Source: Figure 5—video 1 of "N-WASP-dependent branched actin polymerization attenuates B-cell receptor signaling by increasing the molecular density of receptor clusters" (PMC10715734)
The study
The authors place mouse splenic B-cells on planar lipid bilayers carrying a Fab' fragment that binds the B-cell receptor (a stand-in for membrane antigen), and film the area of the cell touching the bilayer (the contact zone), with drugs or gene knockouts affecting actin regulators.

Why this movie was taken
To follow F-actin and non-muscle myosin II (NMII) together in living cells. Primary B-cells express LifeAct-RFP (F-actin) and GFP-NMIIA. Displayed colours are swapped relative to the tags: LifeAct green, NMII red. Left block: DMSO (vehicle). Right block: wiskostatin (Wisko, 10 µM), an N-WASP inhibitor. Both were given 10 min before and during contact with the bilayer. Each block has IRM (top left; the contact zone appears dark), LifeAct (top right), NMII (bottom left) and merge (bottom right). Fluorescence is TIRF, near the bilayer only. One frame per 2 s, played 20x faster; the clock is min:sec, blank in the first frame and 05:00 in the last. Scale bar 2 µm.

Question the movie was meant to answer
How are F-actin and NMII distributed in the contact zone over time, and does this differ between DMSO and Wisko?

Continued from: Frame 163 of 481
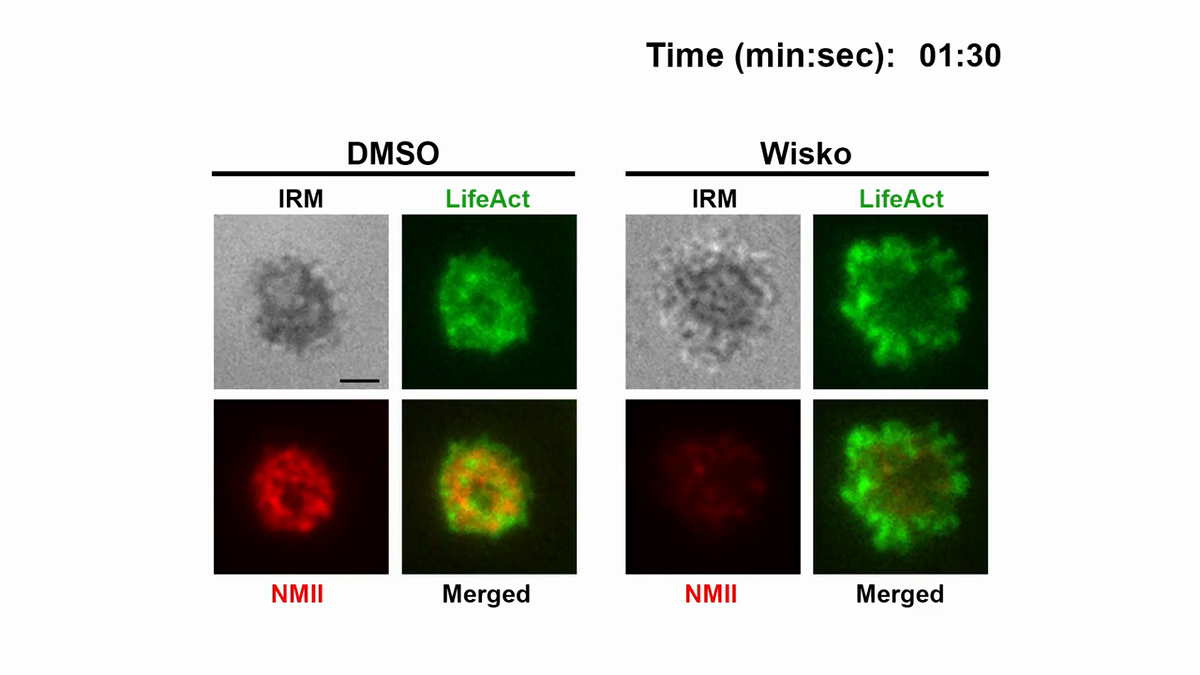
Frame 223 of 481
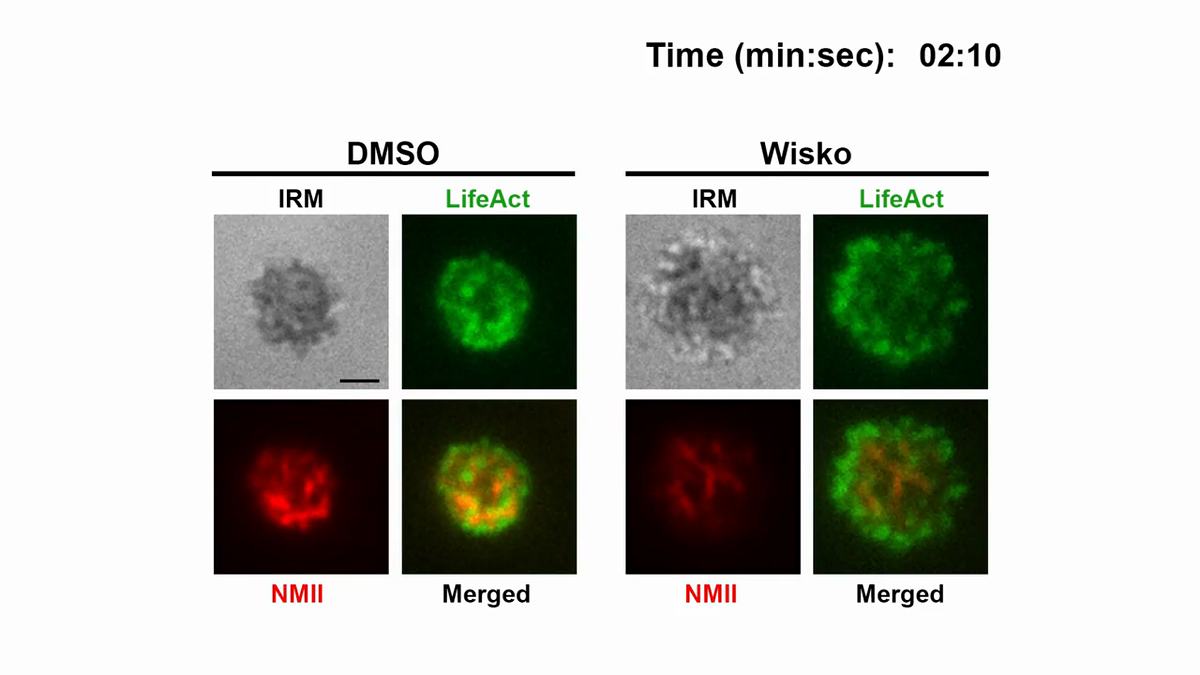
The wiskostatin cell is now assembling its myosin into strands, late and without contracting. One thick, short NMIIA bundle forms off-centre at about 1:36–1:44 and disperses into spots and streaks by about 1:52; from about 1:58 NMIIA gathers again, into thicker, branching strands across the actin-poor interior. Peripheral LifeAct fades and thins to a patchy rim, probably as Arp2/3 assembly slows, with bleaching possibly adding to this. The footprint creeps outward to about 38 µm² and then levels off, so these strands are not pulling the edge inward. The inhibited cell can therefore join minifilaments into larger arrays, which weakens my earlier suggestion that N-WASP is needed to build them; it may matter more for timing, arrangement into a ring, or coupling to the margin.

The DMSO cell has largely paused its contraction, shrinking only a little further to a compact footprint of about 21 µm² with little change in IRM. Its NMIIA ring persists until about 2:02, then resolves into thick, straighter bundles, brightest along one side, with some crossing the former gap. Local actin foci remain among them. Minifilaments are probably merging on realigned actin, redistributing tension rather than closing the ring further.

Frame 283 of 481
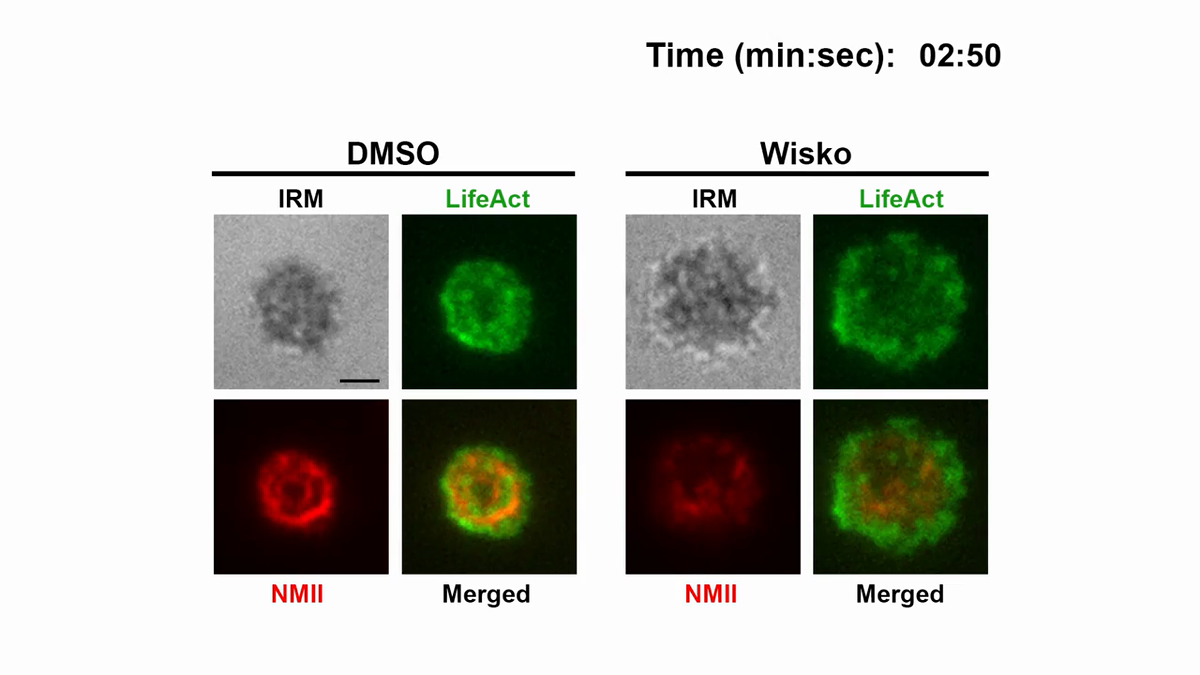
The DMSO cell is rebuilding its myosin ring, so the loss of the ring in the last note was temporary. NMIIA bundles shift from bars crossing the interior to curved strands that ring the centre by about 2:38, and by 2:50 they form a nearly closed ring, thickest on one side, with a smaller loop inside. LifeAct follows, losing its scattered foci and leaving an actin-poor centre. Minifilaments are probably realigning with actin arcs through pulling and turnover. The footprint stays compact and shrinks little, so the ring may be holding tension against the remaining margin and adhesion.

The wiskostatin cell keeps its myosin but not the strands it forms. They hold a branching pattern until about 2:36, then break into scattered patches in a broken, partial circle that is brighter on one side. Total NMIIA at the contact stays nearly constant, so the arrays are being rearranged rather than lost from the membrane. LifeAct meanwhile fills in a more continuous border that still protrudes locally, so its earlier fading was not a lasting slowdown of Arp2/3 assembly. The footprint stays wide, consistent with N-WASP-dependent actin stabilising or coupling myosin arrays rather than being essential for their initial assembly.

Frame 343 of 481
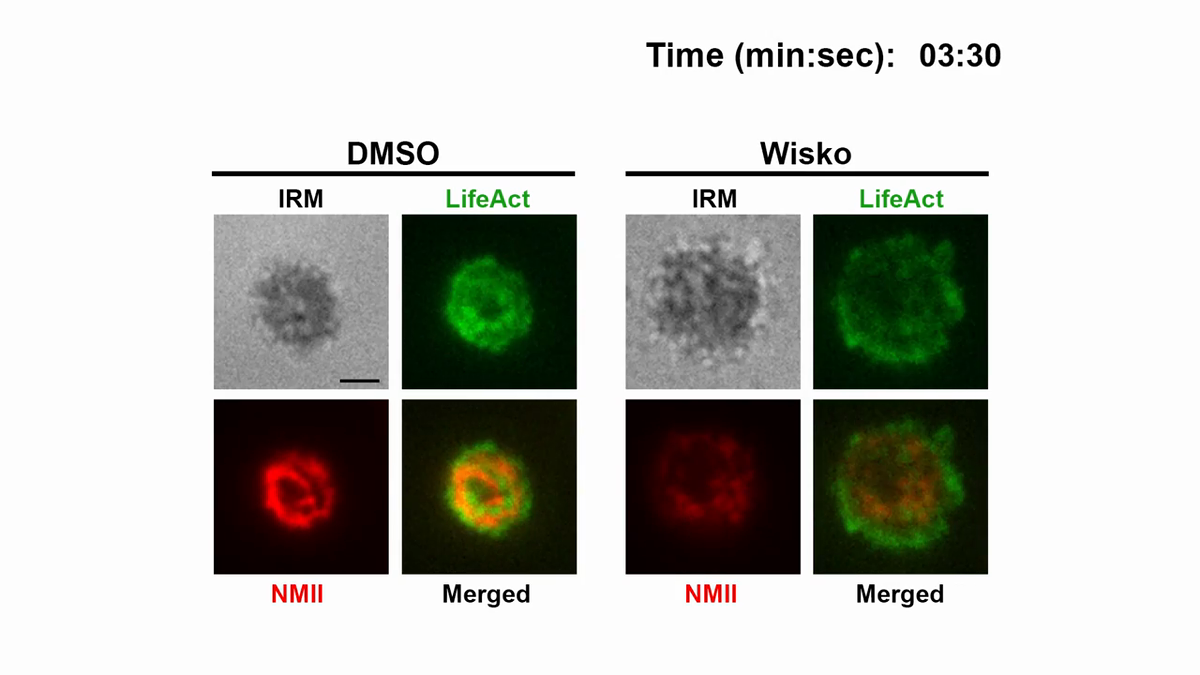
The DMSO cell is holding its contraction with a ring that continually rebuilds itself. NMIIA strands break into shorter, clumpy segments around 3:10–3:22, then rejoin by 3:30 into a thick, nearly closed ring with a bar bridging part of its interior. LifeAct partly fills the centre and then leaves a small gap again, while the footprint barely shrinks. Minifilaments are probably turning over and realigning on actin arcs, so tension is maintained rather than closing the ring further.

The wiskostatin cell repeatedly assembles myosin but does not consolidate it. NMIIA gathers into a one-sided crescent, with a thin arc almost closing a loop around 3:02, then disperses by 3:30 into dim patches in a wide, broken circle. Its actin border pushes out lobes until about 3:22, then thins and dims as one withdraws, yet the footprint stays wide, consistent with weak coupling between these arcs and the margin.

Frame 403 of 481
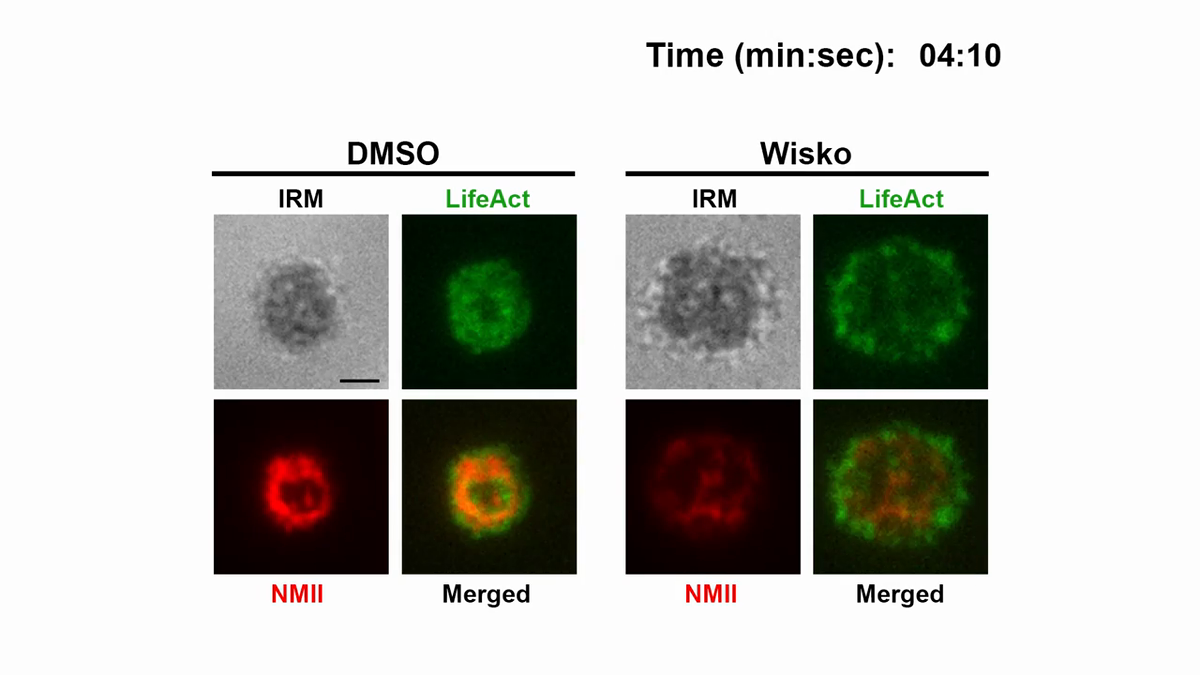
The DMSO cell keeps its myosin ring under renewal and packs it more tightly. NMIIA loses the bar across its interior and rounds into nested arcs by 3:42, breaks into short segments around 3:50, then rejoins by 4:10 as a thick ring around one small gap. The footprint barely shrinks, so minifilaments are probably merging on shortening actin arcs while the margin resists further closure. LifeAct dims, mainly after 3:56, while NMIIA stays bright and IRM stays dark, which argues against membrane lifting and fits reduced actin assembly or net disassembly, with bleaching possibly contributing.

The wiskostatin cell still builds myosin arrays without contracting. NMIIA gathers by about 3:34 into a one-sided band that persists, with changing brightness, for about half a minute, and by 4:10 a branching central strand has joined it, with thin, dim arcs just inside the actin border elsewhere. The border meanwhile breaks into actin clumps, yet the footprint stays wide. Arcs can therefore form near the margin without N-WASP activity, but seem too sparse or poorly coupled to pull it inward.

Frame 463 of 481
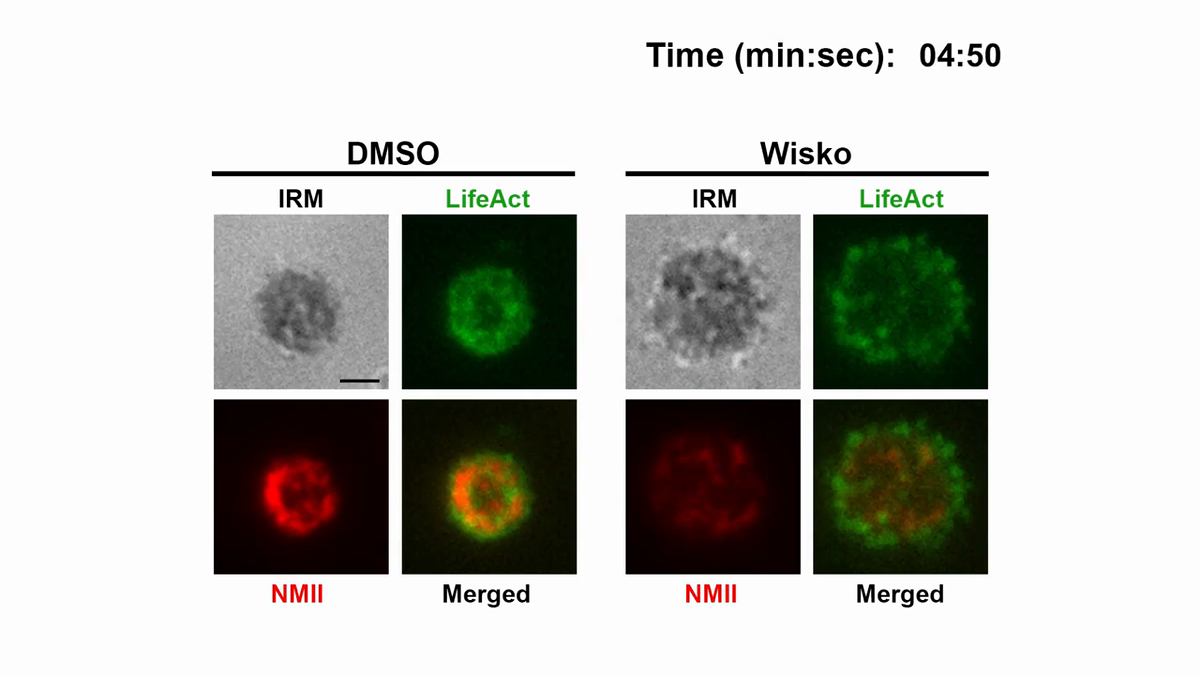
The DMSO cell is in a sustained contracted state, renewing its myosin ring without closing it further. NMIIA keeps a thick ring until about 4:22, opens into a C shape around 4:30–4:36, then by 4:50 is heaviest along one flank, with thinner strands completing the other side. LifeAct forms a band around and partly overlapping this ring, with an actin-poor centre, and the footprint stays almost constant. Minifilament pulling is probably balanced by adhesion, membrane tension and residual actin assembly at the margin.

The wiskostatin cell keeps protruding and remodelling without contracting. Its clumped actin border joins up and pushes out angular lobes by 4:22–4:30, then thins to a ragged rim. NMIIA's central branching strand brightens briefly at 4:16, thins into linked strands, and ends as short, dim segments in a broken circle. IRM keeps its mottled, dark interior with no lasting change, so the membrane stays attached while these arrays come and go. They still form, but seem too sparse, short-lived or poorly coupled to draw in the edge.

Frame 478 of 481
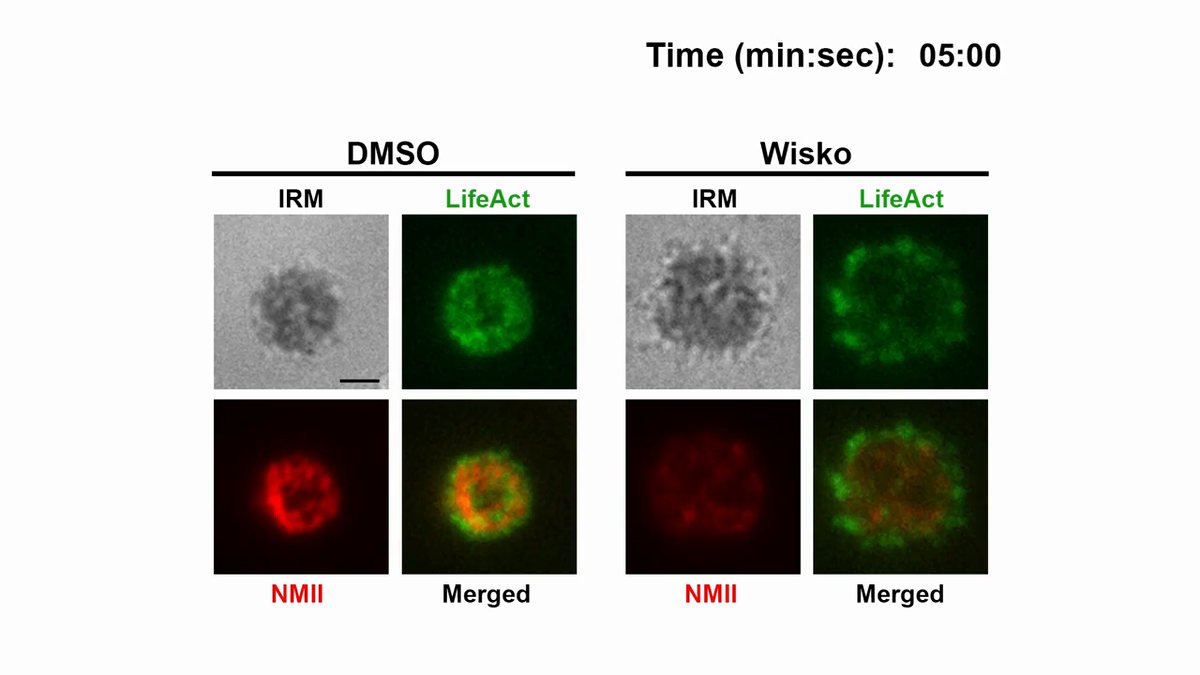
The DMSO cell ends the movie contracted, with its myosin ring still turning over. Over these 10 s NMIIA loses some of its excess on one flank and becomes more evenly spread as short, beaded segments around a myosin-poor centre. LifeAct keeps its surrounding, partly overlapping band, and the footprint hardly changes. Minifilaments are probably exchanging and realigning on actin arcs while inward tension stays balanced at the margin.

The wiskostatin cell ends wide, more than twice the area of the DMSO contact, with its myosin dispersing again. NMIIA's short strands fade within about 4 s into dim spots in a broken circle, while LifeAct gathers into clumps and small lobes on one flank and thins opposite. The edge is still remodelling, probably through remaining Arp2/3 activity from WASP, without drawing inward.

Together, these cells suggest that N-WASP activity matters less for spreading or starting myosin assembly than for sustaining a dense, coupled ring. In other work N-WASP-deficient B-cells contract only at about 7 min (PMC3818172), so a movie ending at 5:00 cannot tell failed from delayed contraction. With one cell per treatment, reporter expression and off-target effects remain alternatives.

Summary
A B-cell spreads by polymerising actin at its margin, then contracts as NMII pulls on actin arcs behind that margin. The DMSO cell lands just before 0:00 and builds a dense LifeAct border. NMIIA accumulates in its interior from about 0:10, while it is still spreading. The contact reaches about 29 µm² by 0:30 and stops growing by about 0:45. It is down to about 25 µm² by 1:10, when NMIIA links into an uneven ring inside the margin, and ring and footprint then shrink together to about 22 µm² at 1:30. Total NMIIA hardly changes from 0:45 to 1:30, so the ring forms mainly by redistribution. The cell then tightens slowly to about 19 µm² and stays compact to 5:00, while the ring repeatedly opens and re-forms and LifeAct dims.

The wiskostatin cell lands first but consolidates slowly. It respreads from about 0:30, reaching about 33 µm² at 1:10 and over 40 µm² by the end, with a lobed actin border and an actin-poor centre. NMIIA accumulates slowly until about 2:10, forms a brief bundle at 1:36–1:44 and branching strands from about 2:00, then repeatedly rearranges without drawing in the edge. N-WASP activity probably helps sustain a dense myosin ring coupled to the margin, while WASP may drive the remaining protrusion.

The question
Partly answered. In the DMSO cell, F-actin shifts from a broad spread network (0:26, frame 67) to a compact band around and partly overlapping an NMIIA ring (1:10, 3:30 and 5:00; frames 133, 343 and 478). In the wiskostatin cell, F-actin stays in a wide, irregular border that ends clumped, and NMIIA is dimmer, later and scattered in broken arcs (same frames). The distributions therefore clearly differ between these two cells, and only the DMSO cell contracts within 5 min. The movie alone cannot establish that N-WASP inhibition is the cause: it shows one cell per treatment, with unknown reporter levels, uneven adhesion and possible off-target drug effects (PMC2527559). In the same paper's IRM movie (Figure 1—video 1), however, another wiskostatin cell and an N-WASP-knockout cell also keep spreading for 5 min while their controls contract, which supports N-WASP for the missing contraction, though not for the myosin pattern. Knockout cells in earlier work contracted at about 7 min (PMC3818172), so this may be delay rather than failure.

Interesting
1. The DMSO ring opens and rebuilds (around 2:02–2:50, 3:50–4:10 and 4:30–5:00) while the footprint barely changes. Tension may be held by exchanging minifilaments. I am confident of the remodelling, less so of the mechanism. FRAP of NMIIA, traction imaging, or acute myosin inhibition after contraction would test it.

2. The wiskostatin cell forms NMIIA strands at about 2:10 and arcs near the border at about 4:10, yet stays wide. From about 2:10 its total NMIIA is roughly three quarters of the DMSO cell's, if both are displayed on one scale, but spread over about twice the area. Low density and poor coupling to the margin may therefore matter more than a lack of myosin at the membrane. Confidence is moderate. Many N-WASP-knockout cells matched for NMIIA level, with actin flow tracking and phospho-myosin light chain staining, would help distinguish these.

3. The wiskostatin interior stays actin-poor while its border keeps protruding and IRM remains largely dark centrally. N-WASP may supply interior actin while WASP, whose phosphorylation rises when N-WASP is inhibited (PMC3818172), or WAVE2, which sits in the peripheral actin ring (PMC10705906), feeds the edge. Confidence is low to moderate. Imaging Arp2/3, WASP, WAVE2 and N-WASP, plus a formin inhibitor, would test this division.

